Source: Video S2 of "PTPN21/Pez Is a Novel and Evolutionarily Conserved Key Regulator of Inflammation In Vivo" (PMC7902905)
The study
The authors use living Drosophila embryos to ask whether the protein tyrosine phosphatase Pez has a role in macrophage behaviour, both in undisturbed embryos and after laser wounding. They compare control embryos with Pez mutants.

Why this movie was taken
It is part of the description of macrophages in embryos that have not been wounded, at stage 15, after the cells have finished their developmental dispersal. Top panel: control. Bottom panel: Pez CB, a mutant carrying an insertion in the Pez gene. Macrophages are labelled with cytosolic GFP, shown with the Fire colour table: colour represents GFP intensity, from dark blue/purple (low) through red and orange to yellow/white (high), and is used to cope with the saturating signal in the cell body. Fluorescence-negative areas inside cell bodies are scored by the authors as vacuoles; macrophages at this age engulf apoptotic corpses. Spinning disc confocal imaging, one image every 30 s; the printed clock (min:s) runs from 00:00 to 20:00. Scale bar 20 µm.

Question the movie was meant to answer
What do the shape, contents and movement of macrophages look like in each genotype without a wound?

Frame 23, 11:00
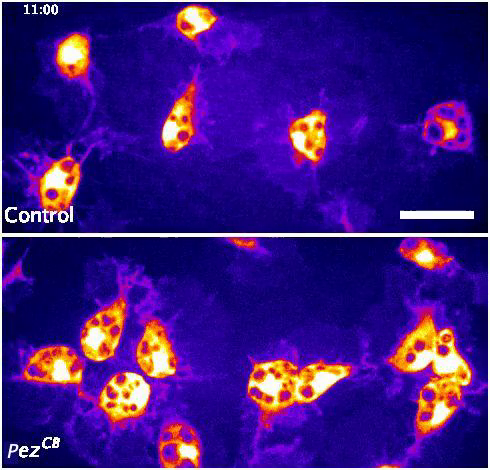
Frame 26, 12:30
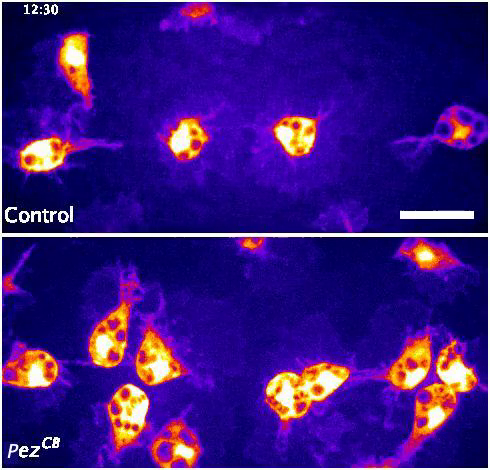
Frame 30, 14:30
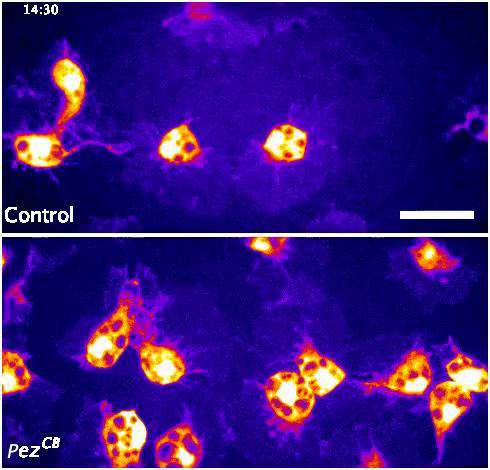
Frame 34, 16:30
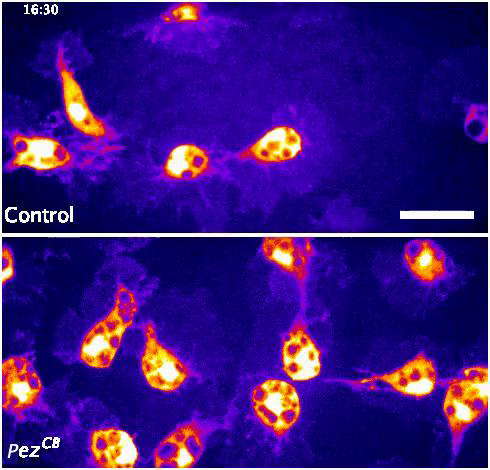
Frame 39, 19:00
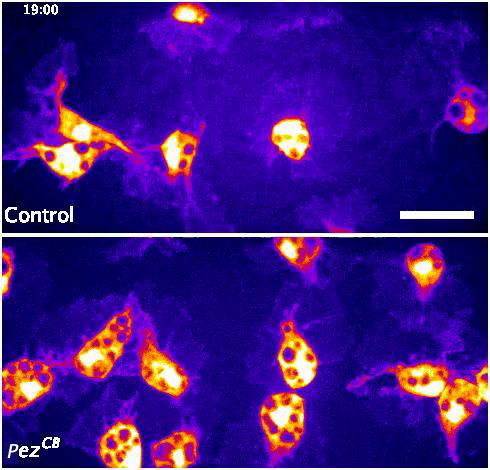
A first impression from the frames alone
Stack of rings on a process becomes a row of vacuoles after cytoplasm fills the process. Frames show a ladder of small rings outside the bright cytoplasm from about 10:00, a blurred tangle around 14:00 to 15:00, and a bright process containing round GFP-negative vacuoles in a row from about 16:00, which then joins the body. Rather than rings sliding to the body, the body cytoplasm appears to advance around them. Inference: this is a second mode of uptake, by cytoplasm flowing out over material held at the tip. The gap in legibility around 14:00 means continuity of individual rings is not proven. It happens where two cells touch, so the material could be shared or contested.

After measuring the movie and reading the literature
Rings on a macrophage arm become internal vacuoles
In one fly embryo macrophage, small hollow rings appear on a thin arm; the arm then shortens and fills with cytoplasm, and at least one ring can be followed until it is a vacuole inside the cell.

What cannot be tested comes first. The label is cytosolic GFP, the same in both touching cells, with no marker for corpses or membrane. What the rings contain, whether they are sealed, whose they were at first, and whether cytoplasm streams actively are all untested.

Macrophages in the Drosophila embryo carry GFP-negative vacuoles that the authors read as engulfed corpses. The first reader saw rings on the arm of one Pez CB cell turn into a row of vacuoles and proposed that body cytoplasm advances over material held at the tip, as a second mode of uptake.

The event is seen, in 1 cell. Closed rings pass a test in frames 22 and 24-29 and in none of 55 comparison regions; the ladder at 10:00 does not pass. The blurred gap can be closed for one ring: the outermost has the same path forward from frame 27 and backward from frame 38, at three gates. In that time its surroundings rise from 47 to 110 units, its core stays dark, and it comes from 70.6 to 50.9 px from the nuclear region, while a resident vacuole keeps its distance. By frame 38 it lies within bright cytoplasm. After frame 38 linking is ambiguous, and the second ring is only probable.

The mechanism as stated is not supported. Between frames 28 and 36 the bright front advances about 14 px, unevenly, and the ring comes in about 15 px. Both happen at once. A second cell in the same panel shows inward movement with filling (frames 3-12), though its last frames lie near the edge and are unclear. In the wound movie, 1 control cell encloses a large ring by measurement and another does so by eye but not cleanly by measurement. These are single, larger rings, so they show that dim rings become vacuoles in controls, not that rows do. The unwounded control panel has no complete example but few cells, so nothing follows about Pez.

The simplest account is several small phagosomes or cups on one arm that retracts and thickens. The paper counts vacuoles and finds no genotype difference; Fig. S2 shows tracks, cell numbers and puncta, not the arrival of vacuoles. The same group had reported arms that draw small pieces down the shaft to the body. What is left as new is a single clear row of particles taken back together on one arm: a modest new case of a known kind.

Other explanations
(1) Second mode, cytoplasm flowing out over stationary material: about 10%. For: front 46 to 60 px over f28-36. Against: ring moves in by 15 px at the same time; the second mutant cell does both.
(2) Rings belong to, or are shared with, the neighbour: about 7%. For: its lamella crosses the arm in frames 22-31. Against: the tracked ring ends inside the upper cell. Ownership of the rings before frame 27 is untested.
(3) Macropinosomes, or holes between folds, rather than cargo: about 15% for content. For: no cargo marker; early rings incomplete. Against: compact dark core kept for at least 5.5 min (frames 27-38).
(4) Late vacuole exported from the body: about 3%. Against: track agreement in both directions. For: at frames 39-41 the neighbouring vacuoles are confusable.
(5) Compression, focus or colour-table artefact: about 2% for the whole event; 0 false rings in 55 regions. A focus change could add to brightness.
The figures answer different questions and are not meant to add up.

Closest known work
Nearest: PMC7262594 (Davidson and Wood 2020, same group; opened by passages). Stage 15 Drosophila macrophages use lamellipodial and filopodial phagocytosis; in the latter, arms up to about 20 µm draw small pieces of material down the shaft into the cell body (5% of control events after UV killing). Same: ring about 19 µm from the nuclear region, brought to the body. Differs and left as new: several rings in a row on one arm of an unwounded Pez CB cell, with the arm widening and filling round them; not described in the passages read, though not every figure or video of that paper was checked. PMC7612538 (opened by passages): successive engulfment of multiple corpses in embryos; no row on an arm in passages read. PMC9674339 (not opened, abstract): zebrafish microglia engulf one neuron at a time. PMC5719076 (not opened): phagosome transport to the perinuclear region.

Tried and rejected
Rejected: stationary rings with advancing cytoplasm. Rejected for the outer ring up to frame 38: export from the body. Came out against my first report: seed-free tracking does not carry the outer ring past frame 38 in both directions, so my earlier 'every frame 27 to 41' was too strong; the upper control wound ring does not rise cleanly and is now by eye only. Not usable: front at threshold 80 (neighbour's lamella, f29-31) and 120 (vacuole walls). A control ring at a process tip was seen in one frame only (frame 11) and not counted. Frequency per genotype not tested: too few control cells; Pez CB embryos also hold more ventral macrophages.

